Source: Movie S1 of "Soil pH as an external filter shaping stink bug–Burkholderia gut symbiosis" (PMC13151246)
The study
The authors examine how soil chemistry, especially pH, relates to the acquisition of Burkholderia gut symbionts by stink bugs, which take the bacteria up from soil in each generation. To colonise the symbiotic organ, swallowed bacteria must pass along the midgut through a very narrow constricted region.

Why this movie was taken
It belongs to a test of bacteria exposed to different pH before feeding. GFP-labelled symbiont (strain RPE64, Caballeronia insecticola) was mixed with phosphate buffer, held at 25 °C for 1 h, and fed to second-instar bean bug nymphs (Riptortus pedestris). Six hours later the midgut was dissected, mounted under a coverslip and imaged by laser scanning confocal microscopy. Green is GFP-labelled bacteria; the grey image shows the gut tissue. Single panel, 40 frames; frame interval and scale are not stated.

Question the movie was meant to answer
Where in this stretch of midgut are the bacteria, and how do they behave over time?

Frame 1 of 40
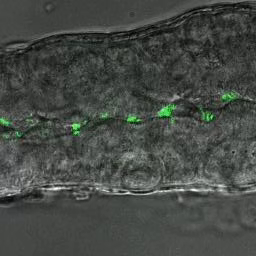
The gut here is a living tube: thick epithelium surrounds a lumen, with a thin outer sheath, probably muscle and basal lamina, along each edge. A swallowed symbiont travels down the midgut through M3, squeezes through the constricted region and enters M4B, the bulb just before the crypt-bearing symbiotic organ M4. In earlier work on this bug the constricted region was only one to a few micrometres wide and filled with a mucus-like matrix; flagella were crucial for crossing it, and distant bacteria such as *Escherichia coli* could not (PMC12820085, PMC13689054). The experiment asks whether an hour at a given pH before feeding changes how the bacteria cope with this journey.

This is most likely Movie S1, captioned as bacteria treated at pH 6.5 within M4B, because the companion movie fits the other caption. If so, these GFP-labelled symbionts have already passed the narrow gate six hours after feeding, as expected from the 2–4 h crossing seen before (PMC12820085). They lie along the winding line where opposing epithelial surfaces nearly meet, collected in separate pockets, and the tissue on either side carries almost no signal. The larger groups are so dense that single cells merge. The rounded body near the outer wall is possibly an epithelial cell or its large nucleus. One frame cannot show whether the bacteria are swimming, carried by gut contractions, or stuck, nor which end leads to M4.

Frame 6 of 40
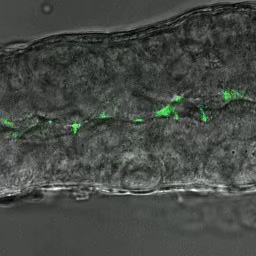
The bacteria are on the move inside a gut that is holding still, which favours swimming over transport by peristalsis. The epithelial folds and outer sheath keep their positions, yet the bacterial groups reshape from frame to frame. The largest group sends out a branch along the neighbouring fold late in the interval, and it is still there now, so the lumen probably forks around the dark body beside it. In the narrow cleft behind it, the compact group shrinks to less than half its area, most of the loss coming in the first steps, as cells leave or drop out of focus.

Beyond the dark body, a broad cluster loses its outer half and narrows to a thin strand. A small patch then appears briefly between it and the farther group, which first loosens and brightens only after the patch has gone, as if some cells had been exchanged. The patch first lies nearer the farther group and then nearer the cluster, so the direction of any transfer is unclear, and movement in depth or local fluid flow could contribute. Most groups stay near their original pockets, with no shared direction of travel. The bacteria therefore seem motile but locally confined, perhaps by narrow gaps between the folds.

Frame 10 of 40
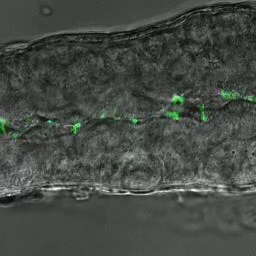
The bacteria at the fork have left the junction and now occupy its two arms, which strengthens the idea that the lumen divides around the dark body. The wedge first rounds up, then flattens into a band along the lower arm while the upper group grows and trails a tail back toward the junction. By the next frame the junction is almost empty, with a dense group in each arm. They probably swam through these connected gaps, though movement in depth could also contribute.

Elsewhere, the groups behave independently. The strand beyond the dark body only becomes straighter and thinner, as if the walls set its shape, while the compact group in the narrow cleft behind the fork barely moves. Behind the cleft, a diffuse patch along the fold fades, whereas the dense pocket next to it keeps its place. Dense signal appears late at both ends of the visible lumen, probably bacteria entering from outside the view. With the epithelium still and no shared direction, bulk flow or peristalsis explains this poorly.

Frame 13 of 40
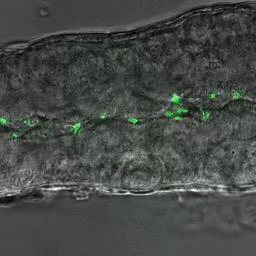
The bacteria are loosening their groups and regrouping within the same pockets, so these are probably changing crowds of motile cells, not fixed plugs. At the fork, the lower-arm group sheds a patch backward along the cleft and then breaks into several short clumps, while the upper group thins, briefly shows faint signal toward the lower arm, and becomes compact again. Farther along, one elongated group contracts, draws out a tail and ends as two separate patches.

The strand I thought was shaped by tight walls widens and splays into branches, so that space is less restrictive than I suggested. The dense signal at both visible ends also quickly declines, showing no sustained influx.

With the epithelium still, these local, unsynchronised changes again favour swimming over gut contractions, although depth shifts could contribute. In other work, this symbiont can wrap its flagella around its body to move through confined spaces; flagella are not visible here. No group makes clear net progress along the gut.

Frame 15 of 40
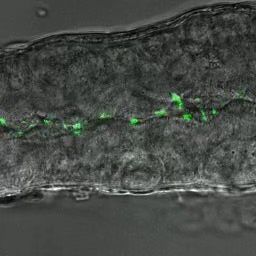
The bacteria at the fork first gather and then part in opposite directions, the strongest sign so far that they move under their own power. The short clumps in the lower arm merge into one dense group near the junction, with faint signal linking it to the upper group. By the next frame, one group lies back along the narrow cleft and another farther into the lower arm, while the upper group trails a curved tail down toward the junction. A single current would hardly separate neighbours this way in a still gut, although local eddies or cells changing depth remain possible.

Beyond the fork, the splayed cluster narrows and the patches above it fade as a small patch appears beside it, perhaps through exchange between them. In contrast, the compact group in the narrow cleft only rounds up in place. Mobility therefore seems to differ between sites, probably because some gaps are tighter or their contents more viscous. There is still no net advance along the gut.

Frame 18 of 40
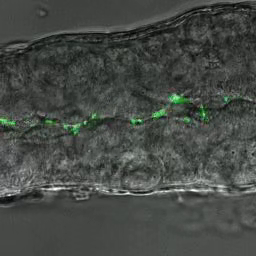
The bacteria appear to use the fork as a route between pockets: the upper group's tail breaks off as its own patch, reaches the junction and forms a chain with the group at the mouth of the narrow cleft. The junction then clears, leaving that group denser, so cells probably joined it, although some may have returned to the upper group, which now stretches farther along its own arm. The lower-arm group has meanwhile faded, through dispersal or movement out of focus.

On the other side of the cleft, another patch draws out along the epithelial fold and shifts toward the neighbouring cluster, now linked to it by small clumps. Swimming along the folds would explain such short transfers in a still gut.

By contrast, the compact cleft group only lengthens in place, and a narrow streak beyond the fork stays put, supporting local differences in mobility. Opposite movements at the fork again leave no clear net advance along the gut.

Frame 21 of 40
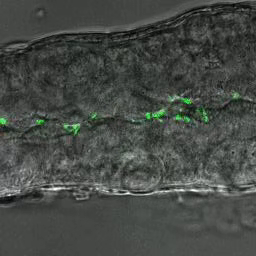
The bacteria in the narrow cleft are not trapped after all. Their compact group stretches toward the fork and then empties from its old position, while a dense clump appears against the group at the cleft's mouth. I had read this cleft as a place of low mobility, but it now looks passable, with cells probably pausing and then swimming on.

The fork is being refilled too. Faint signal leaves the mouth group, enters the lower arm and condenses beside the patch already there. The upper group thins near the junction and stays dense at its far end. Hazy signal briefly lies over the dark body, perhaps cells passing above or below it, so the arms may also connect in depth.

Farther back, the chain between the cluster and its neighbouring patch breaks, and another patch shifts away from the fork. These opposing moves in a still gut again suit independent swimming better than bulk flow, with no shared advance. Beyond the fork, the streak loosens but keeps its place.

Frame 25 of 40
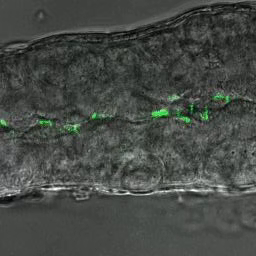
The bacteria keep passing between pockets around the fork while the epithelium stays still. Those left in the narrow cleft disappear and the clump beside the mouth group fuses into it, which supports my revised view that the cleft is passable. The mouth group then stretches a tail to the lower-arm group and pulls back into a compact block, leaving faint signal between them, so some cells probably crossed.

The fastest change is in the upper arm: its dense far end holds for several frames, then empties within one. Signal appears at once beside the dark body just below, and the patch farther along the lumen lengthens and brightens. The cells may have scattered both ways, though a change of depth could also explain this. The fainter near end of that arm barely changes, perhaps because those cells are held in mucus or attached.

Behind the cleft, one patch spreads along the fold and regathers, while the neighbouring cluster loosens only late. Such unsynchronised moves still favour swimming, without clear collective advance.

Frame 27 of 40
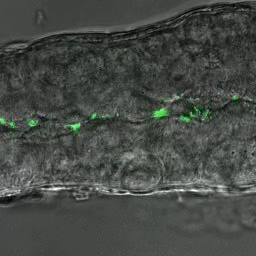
The bacteria in the near end of the upper arm turn out to be mobile. I suggested they were held in mucus or attached, but their patch leaves within one frame, as hazy signal appears over the dark body and reaches toward the lower arm. A frame later the haze is gone, the mouth group is a dense block again, and the lower-arm patch has branched toward the cluster beyond. Some cells probably crossed above or below the dark body, which strengthens the idea that the arms connect in depth, though individual cells cannot be traced.

Farther along, the elongated group shrinks to a compact patch at its far end, either by gathering or by losing cells from the focal plane.

Behind the cleft, one patch shifts away from the fork along its fold, while the neighbouring cluster draws into a wedge and the patch nearest the cleft keeps its place. With the epithelium still, this mix of moving and staying fits swimming cells that pause and restart, again without collective advance.

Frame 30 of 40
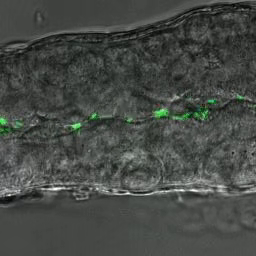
The bacteria are re-entering the narrow cleft, further evidence that it is a passage. The patch just behind it first stretches into the cleft and then shortens, while faint signal appears deeper in. That signal then strengthens into a small patch, slipping slightly away from the fork as it does so. Some cells could have swum forward from behind, but the mouth group also stretches toward the cleft midway, so supply from the fork side is at least as likely, and arrival from another depth is possible.

Beyond the dark body, the cluster gathers a distinct clump along its upper edge. One frame later this has faded and a compact patch lies farther along the fold, as if a small party had left, though a change of depth could mimic this. The lower-arm patch meanwhile lengthens back toward that cluster.

Farthest behind the cleft, a patch disperses as the group at the visible end enlarges, its share of the visible signal rising by about half, which suggests movement away from the fork. With the epithelium still, bacteria seem to be exploring in both directions, without collective advance.

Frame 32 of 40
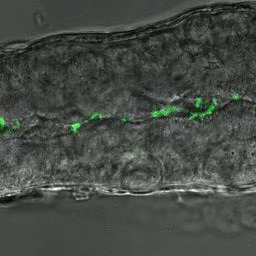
The bacteria beside the dark body are redistributing again, with neighbouring groups joining on one side and spreading on the other. The lower-arm patch leaves the stretch nearest the fork as signal gathers at the cluster beyond, so the two probably merged. The party I thought had left along the fold did not simply travel onward: it turns toward the cluster, and one frame later a continuous curved band runs from the lower arm up to its position. A separate clump also appears above the band, perhaps split from the cluster or risen from another depth.

Meanwhile the mouth group stretches from a compact block into a long streak with a hazy tip reaching over the dark body, again suggesting a route above or below it. Behind the cleft, bacteria extend forward and then partly draw back, while the small patch inside slips slightly away from the fork, so that re-entry has not become a crossing. The epithelium stays still, and this back-and-forth still suits swimming cells without collective advance.

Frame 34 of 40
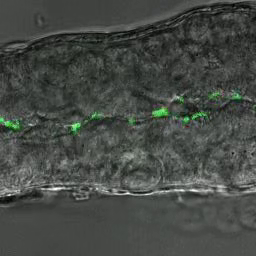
The bacteria around the dark body split up again, so their continuous band was a brief alignment rather than a fixed aggregate. The band breaks within one frame into a round patch in the lower arm and a thin strand beyond it. The patch then holds while the strand thickens into an arc. The separate clump flattens and moves away along the upper fold, becoming more diffuse.

The mouth group draws its hazy streak back into a dense block, and a frame later a small patch appears in the upper arm, which had been empty. Cells from the streak may have crossed over or under the dark body to reach it, but no continuous trail shows this.

The small cleft patch, which had slipped backward, now lies slightly nearer the fork but is faint. At the far end behind the cleft, bacteria also extend toward the fork, while the groups between barely move. The epithelium stays still, so swimming with pauses and reversals remains likelier than peristalsis.

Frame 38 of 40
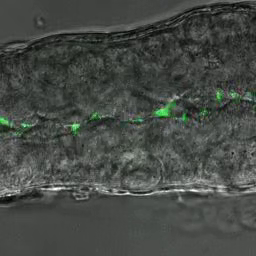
The bacteria at the mouth of the narrow cleft probe one exit after another, as swimming cells might when searching a branched space. Their group first stretches toward the lower arm and joins its patch by a tail, then draws back into a block, leaving that patch smaller. By the current frame it extends a broad wedge into the upper arm, whose earlier patch had nearly vanished. This continuous extension shows an in-plane route into that arm, so the crossing over or under the dark body that I proposed last time is not needed, though signal briefly beside that body leaves it possible.

On the cleft side, a small extension from the mouth group is followed by a streak spanning more of the cleft, so cells are probably being exchanged there, direction unclear. Behind the cleft, a clump separates from the end group toward the fork, while the patch nearest it barely moves. Beyond the dark body, the arc breaks up and regathers faintly. The epithelium stays still, which again favours independent swimming, without collective advance.

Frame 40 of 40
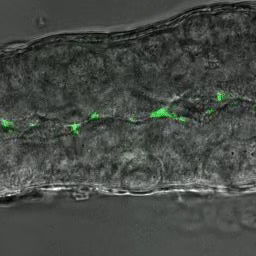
The bacteria at the cleft's mouth reverse once more: the wedge they had pushed into the upper arm shortens, then is gone, while a tail grows along the lower arm and joins the patch there. The upper-arm extension was therefore a brief excursion, as expected of swimmers that turn back often.

Inside the cleft, the streak contracts to a small patch and fades without visibly reaching either side. Behind it, the separated clump keeps shifting toward the fork, becoming fainter, but the two patches nearest the cleft hold their places. One of them, the dense pocket, has stayed put throughout, so its cells are perhaps attached or wedged between the folds. Beyond the dark body, the outermost patches mostly disperse or leave focus.

Over the movie, bacteria stayed within the lumen and exchanged between pockets in a still gut, most likely by swimming, without collective advance. If this is M4B, as its caption says, they had already crossed the constricted region, so they probably kept enough motility after the pH treatment to pass the gate. This movie alone cannot show whether pH altered that motility, or whether any cells go on to the crypts.

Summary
Symbionts swallowed by the nymph must cross a mucus-filled constricted region, one to a few micrometres wide, to get from M3 into M4B and then the symbiotic organ M4; flagella are crucial for this (PMC12820085, PMC13689054). This is most likely Movie S1, captioned as pH 6.5-treated bacteria in M4B, so these cells have probably passed the gate. GFP-labelled bacteria occupy a narrow, winding space between thick epithelial folds, collected in separate pockets (frame 1). The tissue drifts by less than 1% of the gut's width over the whole movie, with no sign of contraction, while the bacterial groups stretch, split and merge, so swimming is likelier than peristalsis.

Around a dark body where the lumen seems to fork, the bacteria move into both arms (frames 6–10), break into clumps (frame 13), and gather and part in opposite directions (frames 14–15). A cleft that first held an apparently fixed group empties at frame 21 as the group at its mouth grows, and bacteria reappear inside it by frame 30. A brief curved band forms beyond the fork at frame 32 and breaks up by frame 33. At the end, the cleft-mouth group extends into the upper arm (frame 38), withdraws, and reaches along the lower arm (frame 40). Many of the same pockets are used at the end, but their shares differ: the cleft falls from about 12% of the visible signal to 1%, and the stretch beyond the dark body from about a quarter to 15%, while the fork rises from 30% to 46%. The frame interval is unknown, so speeds cannot be given.

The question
The movie largely answers the question. The bacteria stay in the central lumen, grouped between the folds, with little signal in the surrounding tissue, in a region the caption places beyond the constricted region. They are clearly dynamic, regrouping and probably passing between neighbouring pockets (frames 13–15, 18–21, 25–27 and 38–40). Opposite movements in a still gut make active swimming the best explanation, but single cells and flagella are not resolved, and local flow or changes of depth remain possible. In earlier work this symbiont moved back and forth yet advanced about 50 µm per minute through the constricted region (PMC12820085); here no net advance is visible. The frames do not show which way M4 lies, or whether any cells get there.

The companion movie fits the pH 7.5 caption, bacteria staying in M3. Its sparse bacteria sit in a wide chamber and nearly all hold their places over 28 frames, in an equally still gut. So movement is not inevitable in such preparations, and the pair agrees with the idea that pH before feeding affects passage. With one gut region per treatment, different densities and no frame interval, it cannot separate a pH effect on motility from the effect of place.

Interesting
First, one pocket behind the cleft is filled in all 40 frames, holds 10–17% of the visible signal throughout, and changes little in internal pattern, while the cleft's mouth is nearly emptied in frames 10–13 and heavily filled from frame 21 on. Motile and apparently held bacteria therefore coexist a short distance apart. Wall shape, adhesion or local mucus could hold the pocket. Mucus is perhaps less likely, because the M4B lumen of uninfected bugs looked clear in electron micrographs, and its bacteria-killing activity is induced by symbiosis (PMC10811733). I am confident of the pattern but not the cause. Tracking sparse labelled cells beside inert beads and adhesion mutants would separate these.

Second, bacteria often shift as dense clumps, such as the cleft-mouth group in frames 25, 32 and 40. They could be swimming together, bound in mucus, or simply crowded by the walls. My confidence in any one is low. Faster imaging of mixed two-label strains, with mucus staining, would test this; a non-motile strain would probably have to be placed in M4B directly, since it should not cross the gate.

Third, the lumen apparently branches around the dark body, perhaps also in depth (frames 10, 26 and 38), so cells might have alternative routes and bypass blockages. I am moderately sure of the in-plane fork and unsure of the depth link. Three-dimensional imaging with a lumen dye and membrane stain would settle it.

